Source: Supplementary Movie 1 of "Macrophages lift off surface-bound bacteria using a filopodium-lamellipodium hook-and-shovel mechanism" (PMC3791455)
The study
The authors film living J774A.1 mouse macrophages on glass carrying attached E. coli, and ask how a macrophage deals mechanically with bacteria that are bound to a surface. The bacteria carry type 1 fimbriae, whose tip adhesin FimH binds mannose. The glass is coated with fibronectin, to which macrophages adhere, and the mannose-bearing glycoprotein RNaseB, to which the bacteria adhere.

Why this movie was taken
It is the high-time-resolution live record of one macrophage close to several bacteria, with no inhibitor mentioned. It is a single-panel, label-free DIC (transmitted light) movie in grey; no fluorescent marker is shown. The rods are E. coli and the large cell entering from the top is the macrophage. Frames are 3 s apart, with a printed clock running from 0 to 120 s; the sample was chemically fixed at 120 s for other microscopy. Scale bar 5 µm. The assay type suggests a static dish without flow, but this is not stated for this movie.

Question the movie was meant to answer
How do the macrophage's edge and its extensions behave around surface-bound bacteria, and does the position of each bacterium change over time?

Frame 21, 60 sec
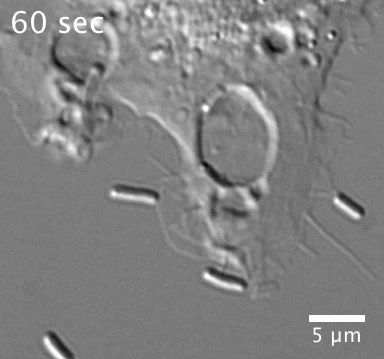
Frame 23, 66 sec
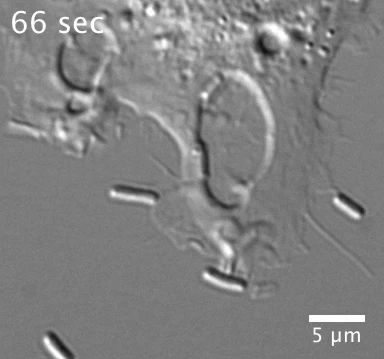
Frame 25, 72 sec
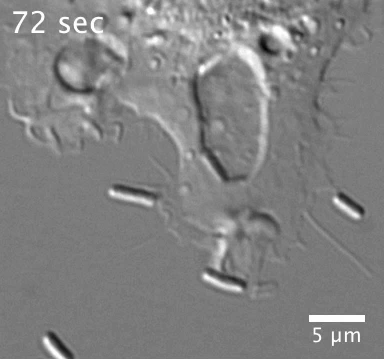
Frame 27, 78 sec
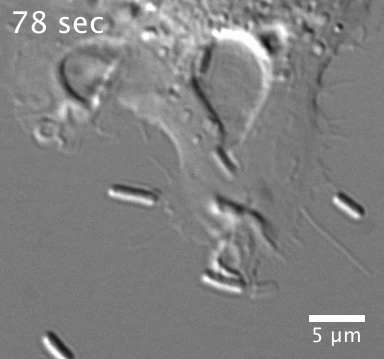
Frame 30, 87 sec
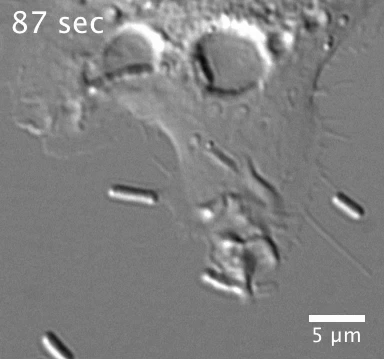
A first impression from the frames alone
The vacuole is drawn inward past a nearly stationary bacterium, tapers against it, then parts from it. Seen: the vacuole's inner end moves roughly 5 µm toward the cell body between 60 and 78 s. The rod in its wall shifts only about 1-2 µm by eye over the whole 60-102 s period. The rod therefore ends up at the vacuole's outer tip, the vacuole tapers to it with straight sides at 75-78 s, and after separation the tapered end withdraws quickly at first and the vacuole rounds. This changes my earlier reading that the vacuole carried the rod inward. Inference: the rod was held by glass, ventral membrane or cytoskeleton and acted as an anchor. The vacuole stretched against it and recoiled when the link failed, like a tug-of-war inside or under the cell. Established: FimH can bind mannosylated surfaces on either side, so residual or new FimH bonds could be that anchor.

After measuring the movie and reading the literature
Vacuole narrows to a bacterium, then parts
In one macrophage, one large fluid vacuole with a probable bacterium in its wall was drawn toward the cell centre, came to a point at the rod, then parted from it and rounded up within about ten seconds, leaving the rod behind; what held the rod was not tested.

Macrophages carry fluid vacuoles inward and also handle bacteria that were fixed to the glass moments earlier. In this movie the two seem to meet, once: one of two rod-associated vacuoles, in one cell, and in none of five other movies, most of which could not show it.

What could not be tested comes first. One label-free view gives no depth, so contact, shared membrane, tension and FimH are all untested.

What is seen. Between 60 and 78 s the inner pole of the largest vacuole moves 4.7 µm inward at 0.21-0.42 µm/s. A rod in its outer wall moves 1.7 µm over 60-81 s, 1.2 µm of it inward, and turns as the wall swings. At 72-75 s the rod is a flat facet with corners at both ends; at 78 s two nearly straight walls meet at its inner end; at 81 s there is a gap (by eye). From 75 s the outer wall retreats at 0.77, 0.77, 0.48, 0.27 and 0.06 µm/s in 3 s steps, and the vacuole rounds. The rod stays parked to about 117 s. Reference bacteria exclude stage drift. The observation is confirmed, with corrections: the rod was not stationary while attached, and the lengthening at 63-66 s is merger or overlap.

What is inferred. A wall-deforming contact that ended by release or by pinching of a neck is the best account. The anchor is weaker. On release the rod did not spring outward and the wall did not speed up; nearby granules also ended within about 1 µm of their start; and the vacuole finished shorter than it began, so rounding into the thicker cell body explains part of the apparent recoil. The second vacuole, in the authors' colouring, kept its bacterium.

Is it a bacterium? Probably. In the authors' confocal panel of this same cell an unlabelled E. coli-positive body is cut by the right edge, 0.8-1.5 µm from the parked rod by my scaling, with similar slope. Its depth is not shown, and cells were permeabilised, so inside and beneath cannot be told apart. The rod's visible length also fell.

The paper does not discuss vacuoles and its figure crops this event out. The nearest work opened is dynein pulling broken vacuole membrane from Shigella. Ten searches found no intact vacuole drawn to a point at a bacterium and released, but that search is thin. The tug-of-war reading remains a hypothesis from a single event.

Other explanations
1) Passive extrusion of a vacuole from the thin edge into the thick cell body, with a trailing tail and no anchor. For: the length falls to 5.9 µm, below its 60 s value of 8.5 µm, and no speed jump at release, so part of the 'recoil' is rounding in z or volume loss. Against: corners and convergence at the rod. About 0.25 as sole cause; likely contributes in any case.
2) Fission of a shared compartment: rod in a tight phagosome joined to a macropinosome, neck pinching at 78-81 s. Fits as well as adhesion; a sub-case of the best account, about 0.35; needs dyes.
3) Optical superposition, rod above or below and never touching. For: no z is shown for this rod. Against: the wall bends at the rod in three consecutive frames. About 0.15.
4) FimH anchoring to glass or membrane. Possible; but if this is the tip rod, its first site was 7-8 µm further out, so it had already left it. About 0.15.
5) Membrane fold, not a bacterium. For: apparent length falls. Against: straight two-sided DIC body, parked to about 117 s, antibody-positive body nearby. About 0.15.

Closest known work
Nearest: PMC10844605 (opened, passages): in Shigella-infected cells dynein pulls pieces of DAMAGED vacuole membrane off the bacterium, which stays. Same: membrane leaves, bacterium remains. Differs: ruptured membrane, bacterial effectors, 30 s frames. Left as new: an apparently intact large vacuole in a macrophage drawn to a point at a rod and released, on a 3 s scale, seen once.
PMC4868309 (opened, passages): tight Shigella vacuole and separate macropinosomes that touch it at rupture; no pulling described in what I read.
PMC13143211 (opened, passages): macropinosomes dock and fuse with phagosomes in Dictyostelium; notes fusion in mammalian cells; no mechanical separation in what I read.
PMC5719076 (opened, passages): 3 µm bead phagosomes move persistently to the nucleus, dynein-dependent, 2.3 µm/min effective; the vacuole pole here moved at 13-25 µm/min over seconds, so the two rates are not strictly comparable.
PMC9630563 (abstract only): macropinosomes resolve into tubules and vesicles. PMC12077215 (abstract only): division of Salmonella vacuoles.

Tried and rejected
Drift or splice artefact: rejected. Lengthening at 63-66 s as stretch: rejected, merger or overlap. Second dark bar in the same vacuole's wall after 75 s as another bacterium: left open; no red in the small part of the confocal crop that covers it, and a label hides some. Identity with the tip rod of frame 1: not shown, it is lost in ruffles at 15-45 s. Recoil constant as a tension measurement: rejected, too few points and a vacuole changing shape in z. 'Nearly stationary': true only after about 78 s. Constant rod outline: withdrawn, the dark length falls. 'Granules stay put': softened to about 1 µm net.

